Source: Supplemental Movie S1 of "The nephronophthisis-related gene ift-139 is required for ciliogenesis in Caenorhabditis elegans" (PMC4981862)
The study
The author cloned ift-139, the nematode counterpart of human TTC21B (IFT139, a subunit of the intraflagellar transport complex, mutated in human ciliopathies), and examines where the protein is found and what it does in ciliated sensory neurons, using mutants, rescue experiments and imaging.

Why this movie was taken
To follow the tagged protein over time in the phasmid cilia, in the tail. Wild-type worms carry a transgene expressing full-length IFT-139 (long isoform) fused to GFP from the ift-139 promoter. Worms were immobilised with levamisole on agarose pads and imaged live by spinning disk confocal microscopy (100x objective) at 20 °C. Single panel, shown in greyscale; bright signal is IFT-139::GFP. Frames were taken at 4 per second; the file has 150 frames, so about 37 s if every acquired frame is included. No clock, labels or scale bar are visible in the frames supplied.

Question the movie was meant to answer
How is the IFT-139::GFP signal distributed in phasmid cilia, and does it change over time, and if so how?

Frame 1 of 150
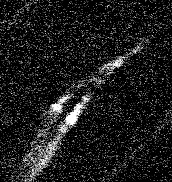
The system is the phasmid, a chemosensory organ in the worm's tail, where the PHA and PHB neurons each send a dendrite ending in a cilium. Cilia cannot make their own protein, so intraflagellar transport (IFT) supplies them. In other C. elegans studies, kinesin-II and OSM-3 carry IFT trains from the base toward the tip, and dynein-2 returns them. IFT-139 belongs to the IFT-A complex, which rides trains both ways and is needed mainly for the return trip. The movie asks whether the tagged protein joins this traffic or stays put.

IFT-139::GFP is already concentrated at two ciliary bases, the brightest swellings, where IFT components normally dock and assemble before entry. Dimmer, diffuse signal behind each base probably marks protein in the dendrites. Ahead of the bases, signal enters both cilia, strong at first, then thin and patchy along converging paths, with another bright stretch farther out and a faint tip. That outer stretch could be clustered trains, overlapping cilia or simply a part in better focus. The two cilia are probably a PHA–PHB pair, though GFP alone cannot name them. The patchiness fits protein carried on trains, but one noisy frame cannot show movement or its direction.

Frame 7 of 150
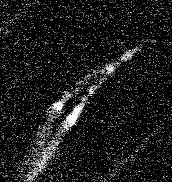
IFT-139::GFP is moving within the cilia while its basal pools stay in place, which favours the idea that it rides IFT trains. Over about 1.5 s, the bright outer stretch advances toward the tip, and a second patch, which becomes distinct where the two cilia converge, follows it outward. In the cilium with the brighter base, a patch just ahead of the base also shifts tipward, more slowly and less clearly.

The simplest explanation is that kinesin motors are carrying trains outward along axonemal microtubules, with the IFT-A subunit as part of the train. If these cilia are about 8 µm long, as reported for PHA and PHB (PMC11970479), the two outer patches moved at around 0.9 µm/s and the inner one at about 0.5 µm/s, in the range of published anterograde speeds. The bases hardly shift, so worm movement is a poor explanation. The earlier idea that the outer stretch was merely overlap or better focus now looks less likely. No return movement can be separated yet.

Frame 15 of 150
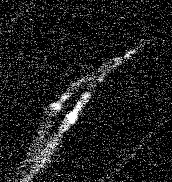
IFT-139::GFP now also travels back toward the bases, so the protein rides traffic both ways, as expected of an IFT-A subunit. In the dimmer-based cilium, a faint patch leaves the convergence soon after the interval starts and runs inward for about 2 s at roughly 1.5 µm/s, taking 8 µm as the cilium length. A similar return runs down the other cilium toward its brighter base. The signal standing well ahead of that base by the end is therefore, at least partly, protein arriving rather than a fresh release. Dynein-2 is the likely motor; published retrograde trains move at about 1.1–1.7 µm/s (PMC3112216, PMC5331336).

Outward traffic continues at the same time. The leading stretch reached the tip region early and faded, perhaps because trains come apart there, although loss of focus could look the same. The patch behind it took its place at about 1 µm/s, while the patch still short of the convergence, nearer its base, moved at about 0.7 µm/s. In other work, kinesin-II gradually gives way to the faster OSM-3 as trains leave the base (PMC11043347); the contrast fits that, but shows no motor.

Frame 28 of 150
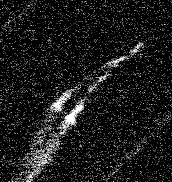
Both proximal pools take in returning IFT-139::GFP while anterograde trains keep supplying the tip in separate batches. In the brighter-based cilium, the signal that stood ahead of the base shrinks back into the pool within about 1.25 s, as expected of a return completing its run. About 2 s into the interval, a small patch appears farther along and moves outward at roughly 0.6 µm/s, probably a separate train that has left the proximal cilium.

In the dimmer-based cilium, the small patch ahead of the base brightens from the time the return reaches it and hardly moves, while the gap behind it fills in. It is probably a proximal pool topped up by returning protein, although supply from the base could add to it.

Farther out, the train that led the distal segment reached the tip about 1 s into this 3 s interval. The tip then dimmed, and another batch had filled it by the end. Behind it, two more stretches now lie in line, as expected if trains enter at intervals.

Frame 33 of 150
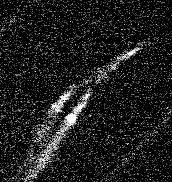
IFT-139::GFP at the tip starts back toward the base while outgoing trains continue. The bright stretch that filled the tip shifts inward by about 1 µm over the first second, and the brightest signal then lies just behind the tip. This is return transport, presumably on dynein-2, at roughly 1 µm/s, although outgoing trains crossing it in the overlapping cilia make the patch irregular.

Ahead of the brighter base, a compact block creeps forward at about 0.3 µm/s and its front stretches toward the convergence, leaving a rounder basal spot. In other work on these neurons, kinesin-II moves at about 0.1–0.35 µm/s across the first micrometre, the transition zone, and speeds up beyond it (PMC11043347). Slow passage through that zone is therefore a simpler reading than a batch held and suddenly released, though nothing here marks the zone.

The dimmer-based cilium also extends its signal outward, joined to the convergence by a faint thread, so its proximal pool probably feeds trains too. Farther out, the streak that had left the brighter-based cilium becomes diffuse, and its speed is uncertain.

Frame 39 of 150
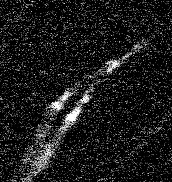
Returning and outgoing IFT-139::GFP cross near the convergence. The batch that left the tip keeps moving inward at about 1 µm/s and meets outgoing material, and together they form a compact cluster that hardly shifts over the last 0.25 s while the axoneme beyond it thins to a weak tip signal. The standstill is therefore probably two opposed streams overlapping rather than a train stopping, although the two cilia cannot be separated here.

In the brighter-based cilium, the block ahead of the base separates into a distinct patch that advances at about 0.4 µm/s, while the basal pool lengthens behind it. It has just left the first micrometre, where trains move slowest, so a gradual start fits better than a hold. Loading seems to continue behind it.

The dimmer-based cilium keeps its proximal pool, but its thread to the convergence fades, so its release of trains remains less certain than I suggested.

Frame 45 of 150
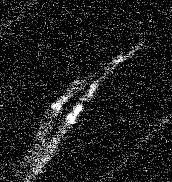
The IFT-139::GFP train in the brighter-based cilium gathers speed as it leaves the proximal zone. Its patch moves slowly at first and then advances toward the convergence, averaging about 0.6 µm/s and never clearly stopping. The gradual acceleration fits trains leaving a crowded entry zone and taking on more OSM-3, as proposed from other work (PMC11043347). The pool behind it extends, briefly bridging the gap, and by the end forms a lobe just ahead of the base. This is probably the next batch being prepared.

The distal cluster comes apart within about 0.5 s, as expected once opposed streams have passed each other. Outgoing pieces stretch on toward the tip, while a faint return continues down the brighter-based cilium toward its base. Afterwards, distal signal breaks into small, changing patches; one near the tip disappears in the last 0.25 s, but turnaround, dispersal and noise cannot be separated.

The dimmer-based cilium's proximal signal spreads as a diffuse streak toward the convergence, leaving a compact base. This strengthens the case, which I had weakened, that it too releases trains.

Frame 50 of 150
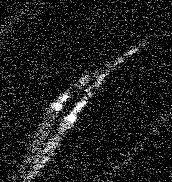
Both cilia now handle IFT-139::GFP the same way, gathering it in a lobe ahead of the base and sending it outward in batches. In the dimmer-based cilium, the continuous proximal streak splits over the 1.25 s into a compact base, a lobe just ahead of it and a diffuse patch nearer the convergence. That patch creeps tipward at about 0.4 µm/s while the lobe stays nearly still, so slow early travel is shared by both cilia.

In the brighter-based cilium, the patch moves on steadily at about 0.6 µm/s and is still short of the convergence. Signal briefly fills the gap behind it, and the basal lobe brightens and lengthens. The return from the tip reaches this zone at about the same time, so the lobe is probably fed by arriving protein as well as by new loading.

Farther out, one batch reaches the tip region within about 0.5 s and a second follows at somewhat under 1 µm/s. Material at the tip lingers and dims, with no new return visible from there yet.

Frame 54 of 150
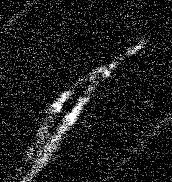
Both cilia now deliver their IFT-139::GFP trains to the convergence, and the trains move faster as they get there. The dimmer-based cilium's diffuse patch goes from about 0.6 to 1 µm/s or a little more and runs up beside the patch from the brighter-based cilium, which advances steadily at about 0.85 µm/s. By the end the two batches lie side by side where the cilia meet, confirming that both cilia feed the traffic here. Acceleration at the same distance in both is what a gradual change from kinesin-II to OSM-3 would give, though neither motor is labelled.

Behind them, the proximal lobes travel much more slowly. The front of the brighter-based lobe creeps at about 0.3 µm/s while the narrow waist between it and the base fills in, and the other lobe lengthens and becomes continuous with its base. The bases therefore probably keep loading protein into a slow entry zone.

Farther out, the leading batch reaches the tip within about 0.5 s, and signal then collects just short of the tip. Arriving trains are the simplest reading; a return may be starting, but it cannot be separated yet.

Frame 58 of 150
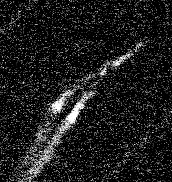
The merged IFT-139::GFP batches at the convergence move into the distal segment at about 1 µm/s, and protein leaves the tip in the opposite direction. The trains from the two cilia advance at similar rates through the interval, without a clear stop; by the end the leading part is a streak in the distal segment, with a smaller patch lagging behind. This is about twice the speed of trains nearer the bases, which fits OSM-3 taking over outward transport, although overlapping trains make the value rough.

At the tip, protein condenses for about 0.5 s and then dims as a return sets off toward the base at roughly 1.4 µm/s. It has covered about half of the way to the convergence by the end, just ahead of the oncoming trains. Dynein-2 is the likely driver.

Behind the trains, the proximal pools start to empty again. The brighter-based cilium's lobe tapers slowly forward toward the convergence, while the other lobe stretches into a faint thread that reaches it. New release from both is likely, though neither batch has clearly departed.

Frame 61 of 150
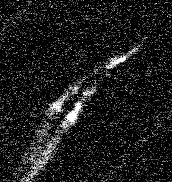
Outgoing and returning IFT-139::GFP meet in the distal segment, leaving a nearly empty stretch of axoneme behind them. The lagging patch closes on the leader, and the two form one bright stretch whose centre advances little for about 0.5 s. The batch returning from the tip passes through it at this moment, so the apparent stall is probably opposed traffic adding together rather than motors stopping. Thin signal continues to the tip.

In the brighter-based cilium, the tapered front of the lobe separates within about 0.5 s into a small patch that moves slowly, still well short of the convergence. The other cilium gathers its diffuse outflow into a similar patch ahead of its base. In both, a train seems to detach from the proximal pool while still in the slow part of its run, as expected if trains only speed up after the entry zone and acquire more active motors on the way. The movie does not report the motors.

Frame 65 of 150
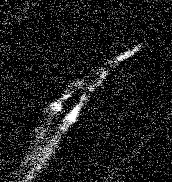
IFT-139::GFP returning from the tip emerges from the distal cluster and runs down the brighter-based cilium. The denser part that appears near the convergence moves toward the base, at roughly 1.3 µm/s, while a separate, fainter outgoing patch creeps forward below it. The stretched signal between the base and the distal segment is thus two streams about to meet rather than one batch being drawn out. This return has been moving since about 2 s before this interval began, so one batch can be followed from the tip region into a single cilium, as expected for IFT-A carried by dynein-2.

The outgoing cluster moves on at the same time, becoming a slimmer streak close to the tip by 1 s, at roughly 0.8 µm/s. The lobe ahead of the brighter base tapers outward again, probably feeding the next release.

The dimmer-based cilium's diffuse outflow creeps tipward and fades, while protein condenses into a compact patch nearer the base that barely moves, consistent with refilling of the proximal pool. Fading could be dispersal or focus loss.

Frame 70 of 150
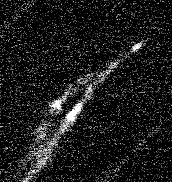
IFT-139::GFP piles up at the tip while a return nears the brighter base and the next trains leave. The distal streak shortens from behind: its rear closes on the tip at roughly 1 µm/s, while its front hardly moves beyond the tip region, leaving a compact spot. Trains reaching the end of the axoneme and stopping there would do this. It is probably where cargo is unloaded and trains are remodelled for dynein-2.

In the brighter-based cilium, the returning batch keeps moving toward the base for most of the interval, passing diffuse outgoing material that ends beyond the convergence. A small patch leaves the lobe within about 0.5 s and travels outward to meet it. The two directions share the same cilium and pass without obviously stopping each other.

In the dimmer-based cilium, the compact proximal patch moves little for about 0.75 s, then spreads outward, and the outflow ahead of it reaches the convergence. So that patch was not simply refilling the proximal pool; it was also the next batch for release.

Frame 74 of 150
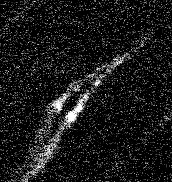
The tip empties almost as soon as IFT-139::GFP has piled up there. Its compact spot stretches and dims within about 0.5 s, and only faint signal remains by 1 s. As it fades, the signal shifts slightly outward rather than back, so protein may be spreading into the last, poorly focused part of the cilium before its trains break up. No return can be seen leaving from this pile-up; IFT-A may go back on dynein-2 in pieces too dim to see. The pile-up was therefore brief, not a lasting store.

In the distal segment, the next batch broadens more than it travels: its front approaches the tip while its brightest part advances about half as far, so its trains probably move unevenly or overlap.

In the brighter-based cilium, the small patch moves on at about 0.6 µm/s and ends as a compact spot just short of the convergence. Behind it, the lobe lengthens across a remaining gap; the return that has just arrived there, as well as new loading, could supply it. The dimmer-based cilium again sends a thin stream to the convergence, but its denser patch stays nearer the base, consistent with partial release.

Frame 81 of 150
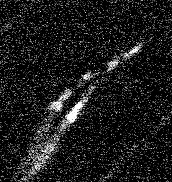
The two cilia dispatch IFT-139::GFP one after the other, giving an unusually clear view of single batches. The compact spot left by the brighter-based cilium crosses the convergence and advances through the whole 1.75 s, becoming a separate patch in the distal part at about 0.9 µm/s. The dimmer-based cilium's patch, still nearer its base, condenses as it moves toward the convergence at roughly 0.7 µm/s and slows for the last 0.25–0.5 s. The difference fits the general rise in train speed with distance from the base. The slowing could be a brief pause, as reported for some single motors in these cilia (PMC5331336), but it is only one or two frames long.

Ahead of both, the broad distal batch thins into a faint line reaching the tip within about 0.5 s, then protein concentrates again just short of it. Later trains catching up could do this, as could protein starting to return, but no return is traceable in this interval.

Behind them, the brighter-based lobe stays dense near its base while a thin front extends toward the convergence, and the dimmer-based lobe becomes a distinct patch. Both are probably next in line for release.

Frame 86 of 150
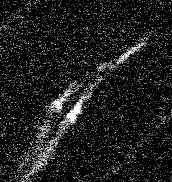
The two cilia now feed IFT-139::GFP into the distal segment as stretched, overlapping material instead of the single batches seen just before. The patch that had become separate there advances at about 1 µm/s and closes on the material ahead, faster than trains still in the proximal cilia. Together they form one tapering streak to the tip, with no compact pile-up there. Trains probably spread out and overlap, and protein beginning to return would blend in too; no return can be separated yet.

The dimmer-based cilium's patch, which had slowed, moves off after about 0.25 s, disperses and reaches the convergence as a faint trail at about 1 µm/s, so any stop was temporary. Behind it, the lobe rejoins the base and draws out into a diffuse streak, probably the next release.

In the brighter-based cilium, a tiny spot separates from the lobe's thin front and moves outward at about 0.6 µm/s, followed by a thin stream. The lobe stays dense, so release here is partial: the cilium can apparently send small loads without emptying its proximal pool.

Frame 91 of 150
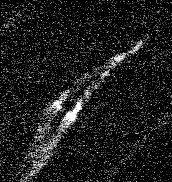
A batch of IFT-139::GFP returns from the tip region and crosses the outgoing trains in the shared distal stretch. The leading outgoing batch runs close to the tip at roughly 1.2 µm/s; where it first seems to linger, the returning batch is passing through it. The return moves inward at about 1.1 µm/s, and by the end it meets the next outgoing material, so the bright second batch now standing behind the leader is a mixture of both directions. What looked like one batch stopping while another travels is better explained by opposed trains than by motors switching on and off.

The dimmer-based cilium's streak divides: a lobe stays near the base while a diffuse cloud moves toward the convergence at roughly middle-segment speed, again a partial release. In the brighter-based cilium, a small patch parts from the front of the dense lobe and creeps outward at about 0.4 µm/s, still in the slow part of its run. Detachment from the lobe therefore comes before a train reaches full speed.

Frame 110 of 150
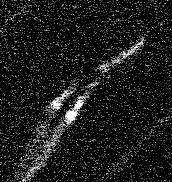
IFT-139::GFP traffic keeps cycling over these 4.75 s, with trains crossing to the tip and protein coming back. The return that was meeting outgoing material in the distal segment emerges from it within the first 1.25 s, and fainter tracks then run down both cilia, reaching the proximal zones about 2.5–3.25 s in. In the brighter-based cilium, the lobe thins into a continuous outward stream after about 1.5 s and is dense again about 1 s later, as this return arrives; it then pinches away from the rounder base. Recycled protein therefore probably helps refill the pool, though the base could supply it too.

The dimmer-based cilium sends out a distinct patch that can be followed to the rear of the distal streak. It speeds up from about 0.4 to 0.75 µm/s on the way, consistent with a gradual change from kinesin-II to OSM-3, although no motor is labelled. Behind it, a weaker batch from the brighter-based cilium fades before it can be timed.

The tip stays dim for the first half, then brightens as a distal batch reaches it, so its signal seems to depend on recent arrivals.

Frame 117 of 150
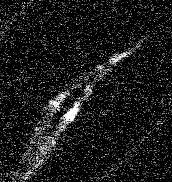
Both cilia pass IFT-139::GFP forward as separate trains, each faster the farther it is from its base. In the distal segment, the rear batch starts at about 0.6 µm/s near the convergence and reaches roughly 1–1.2 µm/s, without a clear stop. Ahead of it, an earlier batch closes on the tip and dims to a faint line, probably arriving and dispersing, though focus loss remains possible. A weak return may already be leaving through the distal segment, but it is close to the noise.

In the brighter-based cilium, the front of the pinched-off lobe moves outward at about 0.5 µm/s and becomes a separate patch, while the basal pool extends into a spindle behind it. It slows briefly near the end, within what overlapping signal could cause. Refilling thus overlaps with release, and detachment again precedes faster transport.

The dimmer-based cilium sends a diffuse outflow to the convergence but keeps a proximal lobe, another partial release.

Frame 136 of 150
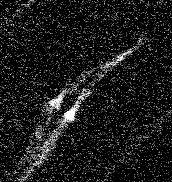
Both cilia run another full cycle, with one IFT-139::GFP train followed outward and another batch followed back. The patch ahead of the brighter base crosses the convergence into the distal part over about 3.25 s, rising from roughly 0.6 to 0.9 µm/s. That fits the gradual acceleration reported as OSM-3 replaces kinesin-II (PMC11043347); no long pause interrupts it. In the first 2 s, a return leaves the tip, crosses outgoing trains and reaches the convergence at about 1.2 µm/s, and a fainter continuation runs on down the dimmer-based cilium.

Behind the outgoing train, the brighter-based pool swells into a long block for about 1.5 s and pinches into base and lobe by 2.5 s. The lobe's leading part advances at only about 0.3 µm/s through the first micrometre, then drains outward as a thin stream, leaving a compact base. This is probably assembly and slow entry of the next trains, with the lobe emptying more fully than in the partial releases. The dimmer-based cilium's lobe also separates, rejoins and thins into a faint trail.

The tip brightens, dims and brightens again as batches arrive, then fades.

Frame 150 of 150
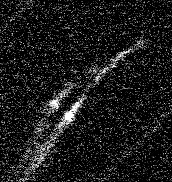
IFT-139::GFP ends the movie still cycling: the brighter-based cilium begins to refill its proximal zone within about 0.5 s, while the stream it had just released gathers into a separate patch. That patch moves at only 0.3–0.4 µm/s for the first second or so, then at about 1 µm/s as it approaches the convergence. The speed-up comes at the distance from the base where other trains also accelerate, so it is consistent with a gradual change from kinesin-II to OSM-3. It then spreads and mixes with other material.

The earlier distal batch condenses at the tip by about 2.25 s, lingers, then dims by the end while signal stays stronger just behind it. Incoming trains or departing dynein-2 cargo could both do this; no return stands out in this interval. The dimmer-based cilium forms a lobe that draws out into a diffuse streak, and the brighter one again extends protein ahead of its base.

Overall, the protein keeps stable basal pools but moves in batches along both cilia, mostly outward and, in fainter batches, back from the tip, as expected of an IFT-A component of trains.

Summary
Phasmid cilia depend on intraflagellar transport because they cannot make protein. IFT-139::GFP behaves like a train component, with lasting pools at two ciliary bases, bright batches that leave for the tip and fainter ones that come back. In other work, kinesin-II and OSM-3 drive outward trains and dynein-2 returns them; this movie shows none of these motors.

Patches moved outward within the first 1.5 s, and by about 4 s returning protein had reached both proximal zones. At 9.5 s, the brighter-based cilium had a separate batch ahead of its base, which moved on outward. The other cilium also released batches, and both streams met at the convergence. Clear returns left the tip at about 7, 13, 21 and 29 s and crossed the outgoing trains. A distal pile-up formed at the tip by 17.25 s and largely dispersed by 18.25 s. Similar cycles continued to 37 s. Taking 8 µm as the cilium length (PMC11970479), outward trains moved at 0.2–0.3 µm/s in the first micrometre, 0.5–0.7 µm/s beyond it and about 1 µm/s in the distal part; returns moved at about 1.0–1.6 µm/s.

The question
The movie answers this well for distribution and for movement in both directions. IFT-139::GFP is concentrated at both bases, dimmer in the dendrites, and patchy along the cilia to the tip. The basal pools persist in frames 1, 39, 61, 86 and 150, while the patches rearrange between them. Frames 1–15, 74–81 and 117–130 best show outward movement. Frames 8–16 and 62–70 show returns running down a single cilium, and frames 28–39, 85–96 and 116–126 show returns from the tip. The protein therefore very probably travels on anterograde and retrograde trains. Returns are fainter and harder to follow than outward trains, and many may be missed; the scale is assumed.

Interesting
1. Trains creep through the first micrometre and speed up smoothly, about three- to fivefold, by the distal part. This matches slow passage through the transition zone followed by gradual replacement of kinesin-II by OSM-3 (PMC11043347). I am confident of the acceleration, less so of its cause. A transition-zone marker and tagged kinesins in the same cilia would test it.

2. Several apparent pauses of distal batches (frames 38–39, 58–61 and 86–88) fall where a return crosses outgoing trains. Opposed traffic, rather than motors stopping, probably explains them. I am moderately sure, because the two cilia overlap there. Imaging a single labelled cilium would settle it.

3. The tip accumulates protein and empties within about 1 s (frames 65–74), yet this largest pile-up gave no visible return. Its signal shifted outward as it faded, so focus loss may contribute. Photoactivating protein at the tip, with a static ciliary marker and a dynein-2 mutant for comparison, would show where it goes.

